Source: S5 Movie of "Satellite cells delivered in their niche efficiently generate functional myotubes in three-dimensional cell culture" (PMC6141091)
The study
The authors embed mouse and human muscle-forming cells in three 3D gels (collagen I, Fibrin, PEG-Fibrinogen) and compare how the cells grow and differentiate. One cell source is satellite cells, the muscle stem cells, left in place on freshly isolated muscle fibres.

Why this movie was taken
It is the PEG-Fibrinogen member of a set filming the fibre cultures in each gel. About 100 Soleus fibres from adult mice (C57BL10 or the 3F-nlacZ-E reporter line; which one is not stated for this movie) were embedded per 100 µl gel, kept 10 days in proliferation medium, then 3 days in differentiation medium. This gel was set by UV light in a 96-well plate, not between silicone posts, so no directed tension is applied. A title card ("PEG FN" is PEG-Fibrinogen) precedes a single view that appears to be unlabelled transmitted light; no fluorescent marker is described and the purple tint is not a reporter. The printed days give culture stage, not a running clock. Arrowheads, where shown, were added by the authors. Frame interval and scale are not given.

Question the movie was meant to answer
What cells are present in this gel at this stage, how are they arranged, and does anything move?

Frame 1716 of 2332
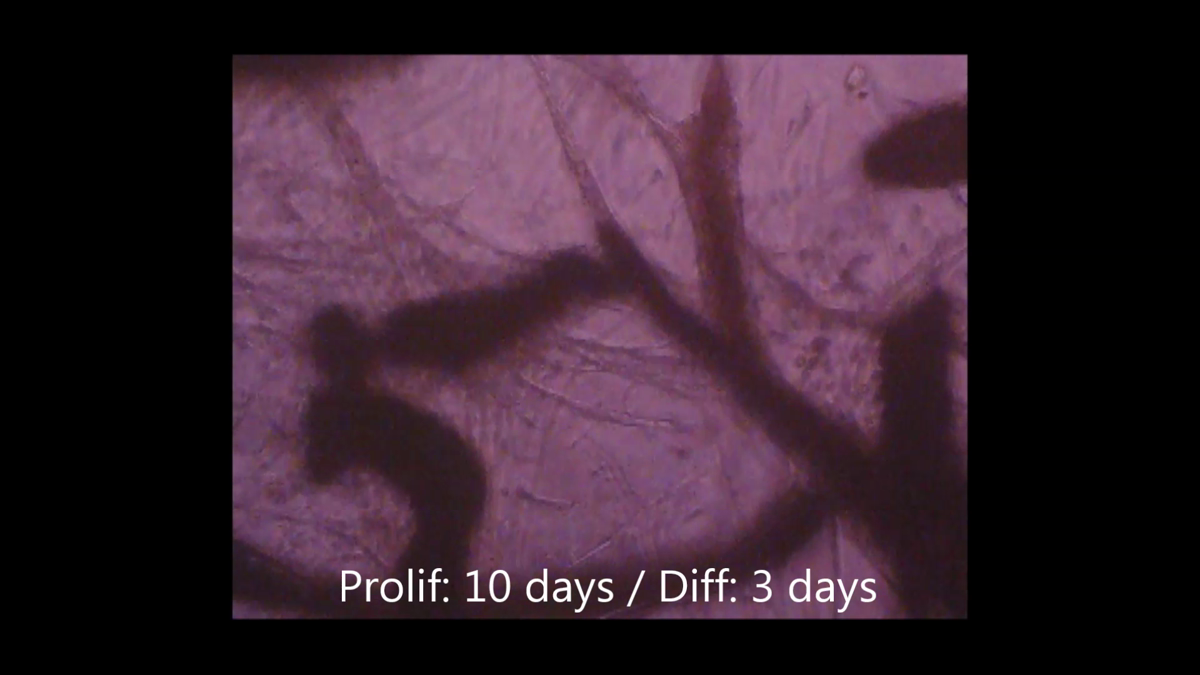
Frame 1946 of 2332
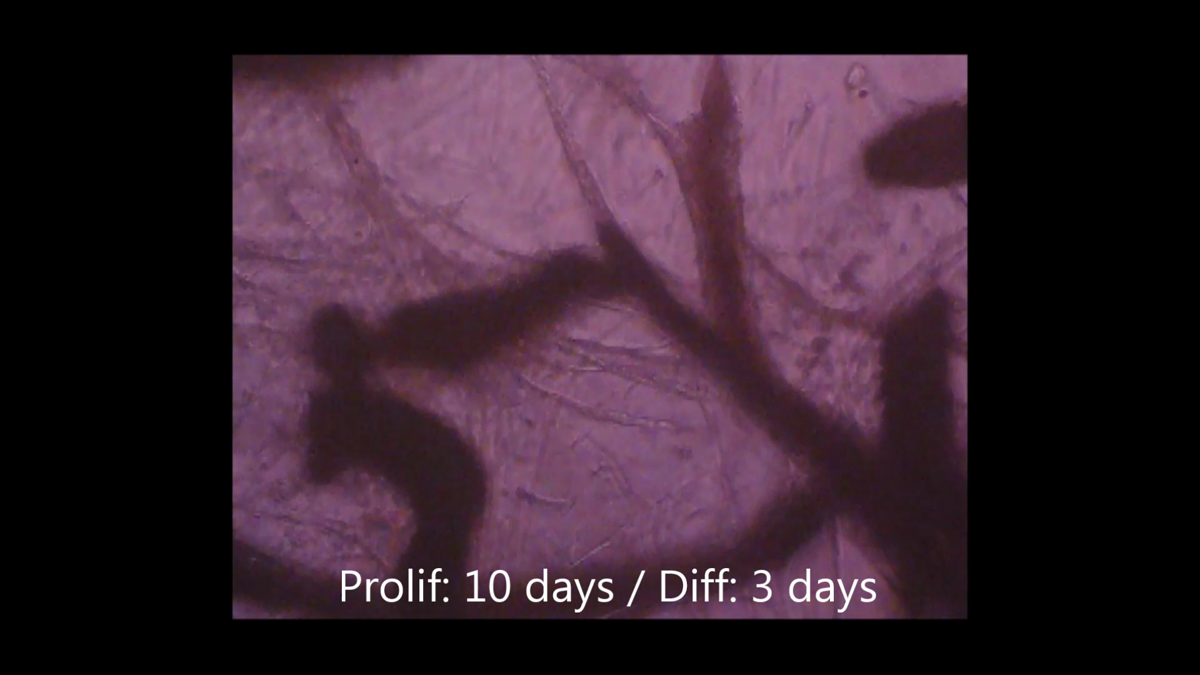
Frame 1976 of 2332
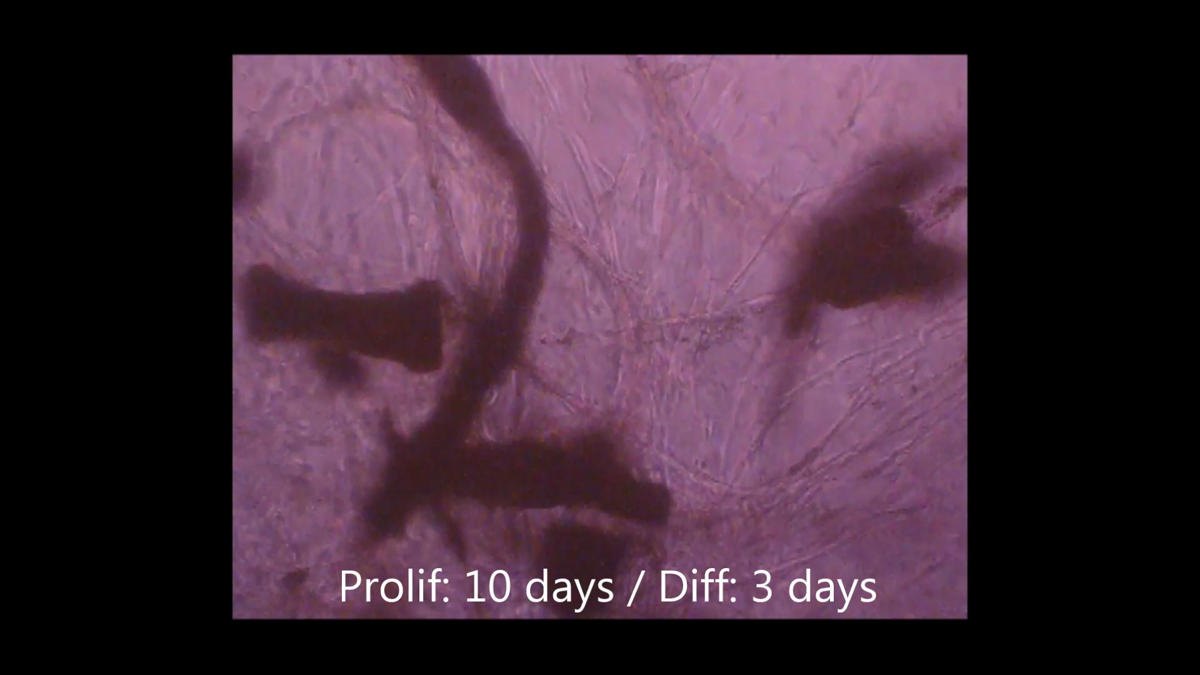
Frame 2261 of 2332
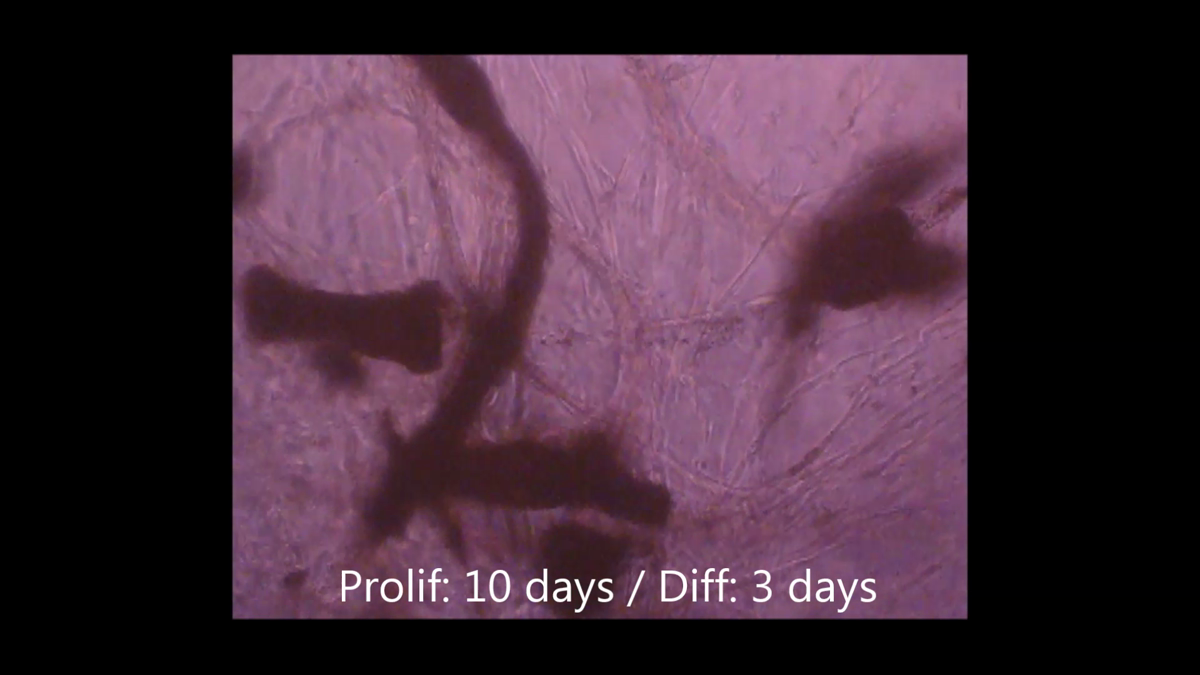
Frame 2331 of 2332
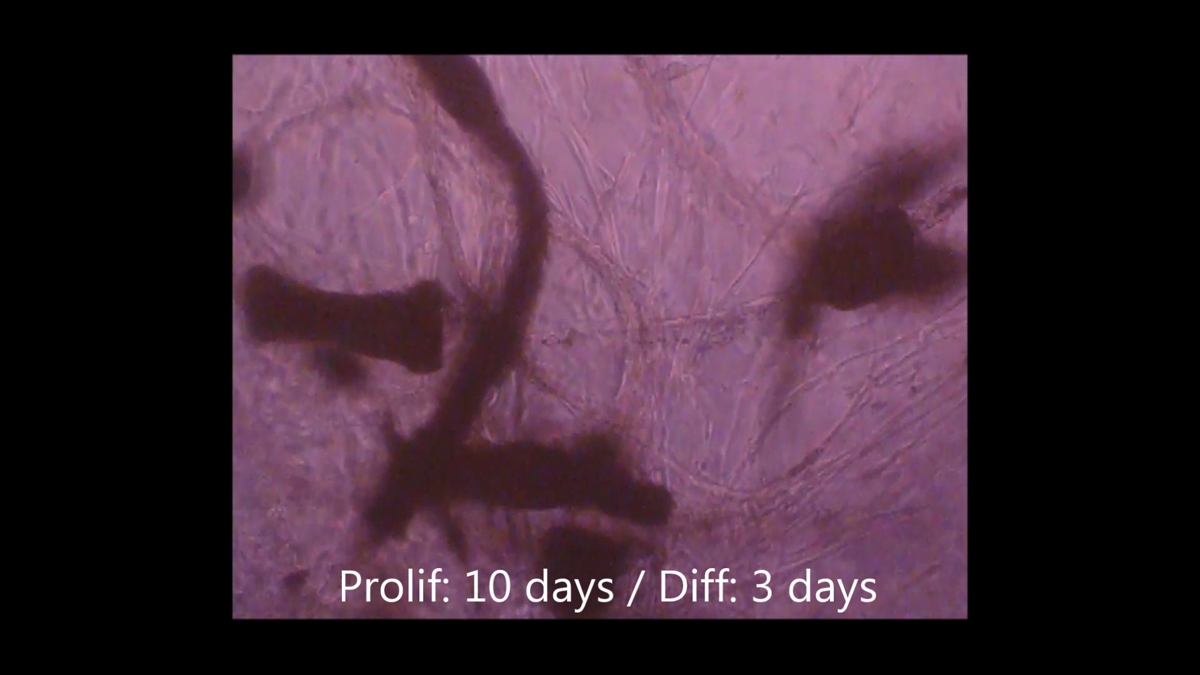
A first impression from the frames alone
Groups that had their own timing now move in step across an opaque fibre. Seen: in the last take, strand, fan and pocket edge move together. In earlier takes the pocket edge gave isolated tugs (near 413, 457, 509 and 541), and the fan continued small movements after the strand had stopped. Inference: the strong strand may simply drag the rest through fibre and gel, stretch may trigger neighbours (mechanical entrainment), or excitation may be shared through fusion or gap junctions, which immature muscle cells can have. Entrainment through the matrix would be the most interesting of these.

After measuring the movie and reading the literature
One beating muscle strand probably drags its neighbours
In the last take of this gel movie three places move together on both sides of an opaque muscle fibre, probably because one strongly beating strand pulls on the others, and the pocket edge also moved with that strand during a few beats of the first take.

What cannot be tested comes first. The movie has no calcium or force signal, and only every fourth frame was available, so the cause is inferred. Everything concerns one field in one gel.

The last take shows a curved strand beating beside a long opaque muscle fibre, a fan of thin cells near a blunt fibre tip, and an arched strand edging a pocket beyond the long fibre. The togetherness is real: at 30 of 30 strand beats the pocket edge and fan move with it, with r = 0.91 and 0.95, while background does not. The isolated pocket tugs in the first take are real too, nine of them.

A change from own timing to shared timing is not established. Takes 1, 2, 3 and 5 show the same field, the last turned by about half a turn. In the first take the strand beats four times in frames 177-213; the pocket edge moves sideways with it in four and inward in three. When the strand is silent, only the pocket's own tugs remain. So, for the pocket, what differs is mainly whether the strong strand is active. For the fan the case is weaker: its correlation with the strand was about 0.4 in take 2's burst and 0.15 in take 3, so a difference in coupling, or merely in focus, remains possible. The order of takes is not a known clock.

The best explanation is drag. Most strand-linked motion points to one sink on the strand, where mean convergence is about seven times that of the pocket edge. The opaque fibre, probably spent (inference), moves along in the last take. Most tellingly, the pocket's own tug goes outward, while with the strand the edge goes inward.

Several measurements speak against simple drag. The pocket edge moves more than the pocket interior, and its peak convergence is only 2.6-fold below the strand's. In take 1 the fibre hardly moved while the pocket did. A tether, poor tracking in a featureless area, or a second active cell could explain this. I give drag about 65%, and active co-contraction of some kind about a quarter at most.

The other four movies have no equivalent arrangement. The source paper reports contraction but not coupling. Passive movement around a contractile centre is established in heart-cell cultures (PMC5583397); mechanical synchronisation is reported for heart spheroids (PMC8313529) but not shown here. I rate this an ordinary effect and a caution against counting every moving strand as contracting.

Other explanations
1. Shared excitation by fusion or gap junctions, with a pocket-edge cell other than the take-1 puller. About 20%. For: no resolvable lag; local displacement and convergence peak at the pocket edge; little fibre movement in take 1. Against: one dominant sink, very low mean convergence at the fan, direction opposite to the known pocket tug.

2. Stretch triggers neighbours (entrainment through the gel). About 5%. For: known in heart cells; the fan is more tightly coupled in the last take than in takes 2-3. Against: the pull at the pocket is opposite to its own tug, and no transition from independent to locked is seen. The missing outward tugs in the last take are not decisive, since they also pause from 205 to 361 in take 1.

3. Different focus or framing alone changes the apparent coupling between takes; this can add to any explanation. The takes are focused and framed differently and I could not test it.

4. Camera or compression artefact. Under 5%. Directions differ by site, background is uncorrelated in the last take, and global shift (SD about 0.2 px) was removed. In take 1 the authors' arrowhead overlaps the strand burst, but beats also appear about 70 px from it and end before it goes.

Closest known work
Nearest: PMC5583397 (passages opened), optical flow in heart-cell cultures. It states that force at one place can move distant passive cells, uses convergence to tell contractile centres from passive movement, and finds early centres out of step. Same: physical situation and test. Different: heart-cell layers. What is left as new is only an example with skeletal strands among fibres in PEG-Fibrinogen.

PMC8313529 (passages opened): heart spheroids linked only mechanically beat in synchrony; it cites cell pairs entraining through a substrate. Different: true synchronisation of active oscillators, not shown here.

PMC10427763 (opened): myotube contractility by image velocimetry; the words searched gave no passage on passive coupling.

PMC6389954 (abstract only): matrix limits force transmission from engineered myotubes.

PMC6141091 (source): contraction reported, coupling not.

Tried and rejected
Frame differences did not separate the sites. A first registration failed for software reasons and was replaced by masked correlation. Lag was limited by the every-4th-frame decode, and per-beat gains were too noisy to test for a constant ratio. The first decomposition of the other movies was spoiled by arrows and cuts; S3 and S4 were redone on clean segments. Searches on myotube coupling gave nothing closer.

